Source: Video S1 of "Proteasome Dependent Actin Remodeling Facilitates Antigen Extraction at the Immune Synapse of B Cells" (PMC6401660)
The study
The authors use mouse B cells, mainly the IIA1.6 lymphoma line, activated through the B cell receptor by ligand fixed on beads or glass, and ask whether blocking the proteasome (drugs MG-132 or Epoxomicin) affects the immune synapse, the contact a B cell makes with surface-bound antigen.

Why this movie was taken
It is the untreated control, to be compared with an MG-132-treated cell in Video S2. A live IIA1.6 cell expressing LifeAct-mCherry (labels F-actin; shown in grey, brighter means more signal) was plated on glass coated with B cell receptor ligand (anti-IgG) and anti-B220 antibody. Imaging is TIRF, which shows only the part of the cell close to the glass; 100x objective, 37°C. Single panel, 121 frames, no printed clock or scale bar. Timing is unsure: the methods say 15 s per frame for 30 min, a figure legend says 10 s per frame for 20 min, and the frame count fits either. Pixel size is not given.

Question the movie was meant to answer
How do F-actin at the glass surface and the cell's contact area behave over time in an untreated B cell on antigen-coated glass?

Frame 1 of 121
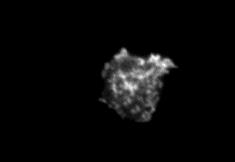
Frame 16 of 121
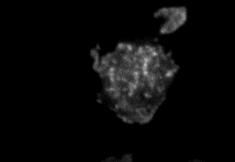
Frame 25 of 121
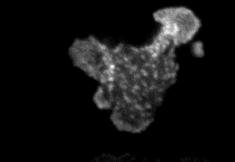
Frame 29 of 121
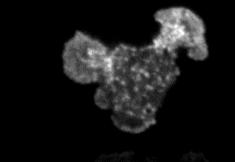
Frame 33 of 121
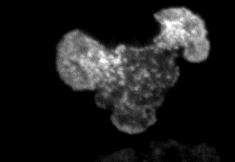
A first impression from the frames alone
Actin-rich outposts land away from the main contact and are then joined to it. Seen: an isolated contact appears at frames 3-4 and enlarges. Puncta appear in the gap by about frames 14-18 while a dense actin patch builds on the body margin facing it. A neck forms by frame 21 and a wide bridge by frame 25. A second satellite lands beside the sheet and fuses with it by frames 29-31. Known: B cell spreading is usually described as outward protrusion from a continuous edge. Inference: membrane above the TIRF zone may drape onto ligand at a distance and then zipper backward, so contact grows by discontinuous capture. The alternative is two cells, a doublet or two daughter cells, meeting on the glass.

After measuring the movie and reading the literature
B-cell contact grows by joining separate patches
In both movies a second actin-rich patch touches down on antigen-coated glass a few micrometres from a B cell's main contact and the two then meet, but nothing in the data shows whether the patch belongs to the same cell or to a second cell attached to it.

What cannot be tested comes first: no nuclear or membrane marker and no z-stack exists for these cells, so whether the outlying patch and main footprint are one cell is open, and so is any mechanism.

What is seen is solid. In the control cell a second actin patch, absent in frames 1-2, appears at frames 3-4, 36 pixels beyond the footprint and 76 from its centre. It stays separate until frame 17-18 at four thresholds, growing to 724 pixels while the gap falls to 3.6. A punctum sits in the gap from frame 12; a 4-pixel neck at frame 18 widens to 28 by frame 25 and about 56 late. One axis suggested that the patch did most of the closing, but whole-mask measurement shows both edges advancing, equally at low thresholds, so backward zippering is not shown. The satellite starts only 4 pixels from the sheet and is marginal.

A landing and approach also occurs in the MG-132 cell, 2 of 2 cells in all. Seamless joining occurs in 1 of 2: the MG-132 cell keeps a dim line to the end, and its touching time depends on threshold.

For S1 I put a same-cell protrusion or lobe at about 50%. Actin fills the neck without a seam, the lobe stays small and starts as bright as the footprint. Attached or daughter cells come close, at about 43%. The spacing is about one cell diameter, the S1 lobe ends three times brighter than the rest, and the area is one or two cells' worth depending on an uncertain pixel size. Passive draping is unlikely, because the first footprint is already as wide as a suspended cell. An empty gap proves little, as S1's background is clipped.

The paper prints both outposts in Fig 3E without comment. Its Fig 4A shows a fixed control footprint of two lobes joined by a bridge and analysed as one cell. That resembles the end state, and could equally be a cell pair; it means such shapes entered the authors' single-cell measurements in at least one printed example. The nearest opened paper, PMC6591008, describes multiple lamellipodia and probing protrusions. Left as new, if this is one cell, is a detached landing that later joins. Two display cells give no frequency, and the interest is modest.

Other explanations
Two cells, a doublet or daughters, meeting on the glass: about 43% for S1, more likely than not for S2. FOR: spacing 76 px (9.8-13.6 um), about one cell diameter; gap punctum could be a midbody or tether; S1 lobe actin decouples late; S2 dim line; at 0.18 um/px S1 area is 581 um2, about twice the published mean; Fig 4A shows a dumbbell control footprint at 30 min, with no nuclear stain. Daughters would share LifeAct level, so similar brightness does not exclude them. AGAINST: no seam in S1, neck reaching about 56 px, small lobe. A continuous actin signal does not prove a continuous membrane at this resolution.
Continuous low-actin adhered membrane already in the gap: about 5%; untestable in S1 (clipped), and S2 gap signal (8-29 against about 1) may be halo.
Focus or display artefact: under 2%; main area steady while the patch appears, stable over thresholds 8-30, recurs in S2.
Satellite: a 4 px gap is near resolution; an undulating sheet edge suffices.

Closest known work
Nearest: PMC6591008 (opened by passages). B cells on immobilised anti-Ig form multiple large lamellipodia and engulf filopodia with new lamellipodia; on antigen-presenting cells they send actin-rich probing protrusions. Same: protrusive, lobed actin spreading in a B lymphoma line. Left as new, if one cell: a patch that first appears detached by several um and then joins; not found in the passages read, which call coverslip spreading predominantly symmetrical.
PMC10036606 (opened by passages): many separate microvillar close contacts within a T-cell footprint, under 0.5 um; discontinuous contact at a smaller scale.
PMC9455874 (opened by passages): protrusive zipper model, including discrete adhesion sites, axisymmetric.
PMC8155528 (opened by passages): same lab and assay; area, aspect ratio, retrograde flow; no outposts in passages read.
PMC8318000, PMC10705906, PMC9729986 (opened by passages): radial lamellipodial spreading.
PMC7922487, PMC8488633 (opened by passages): T-cell contact growth and close contacts, no joining of outposts found. PMC12265740: short text only, no match.

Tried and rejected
'Outpost spreads mainly backward': came from one axis; whole-mask closest approach gave equal advance at low thresholds; withdrawn. In S2 the same measure was inconsistent across thresholds. Total area as a test of one versus two cells: pixel size 0.13-0.18 um gives 303-581 um2 and opposite answers. Overhang as directional haze in S2: outpost sectors 5.1-6.7 against 4.4-8.5 elsewhere before landing, and halo makes the test weak. LifeAct brightness as cell identity: daughters would match, F-actin density confounds. Satellite as a strong second outpost: gap only 4 px. Left lobe as an outpost: attached or nearly so at frames 16-17. Other isolated pieces: after frame 23 every one listed in S1 (list printed to frame 77) lies in the lower right, where the dim neighbour is.

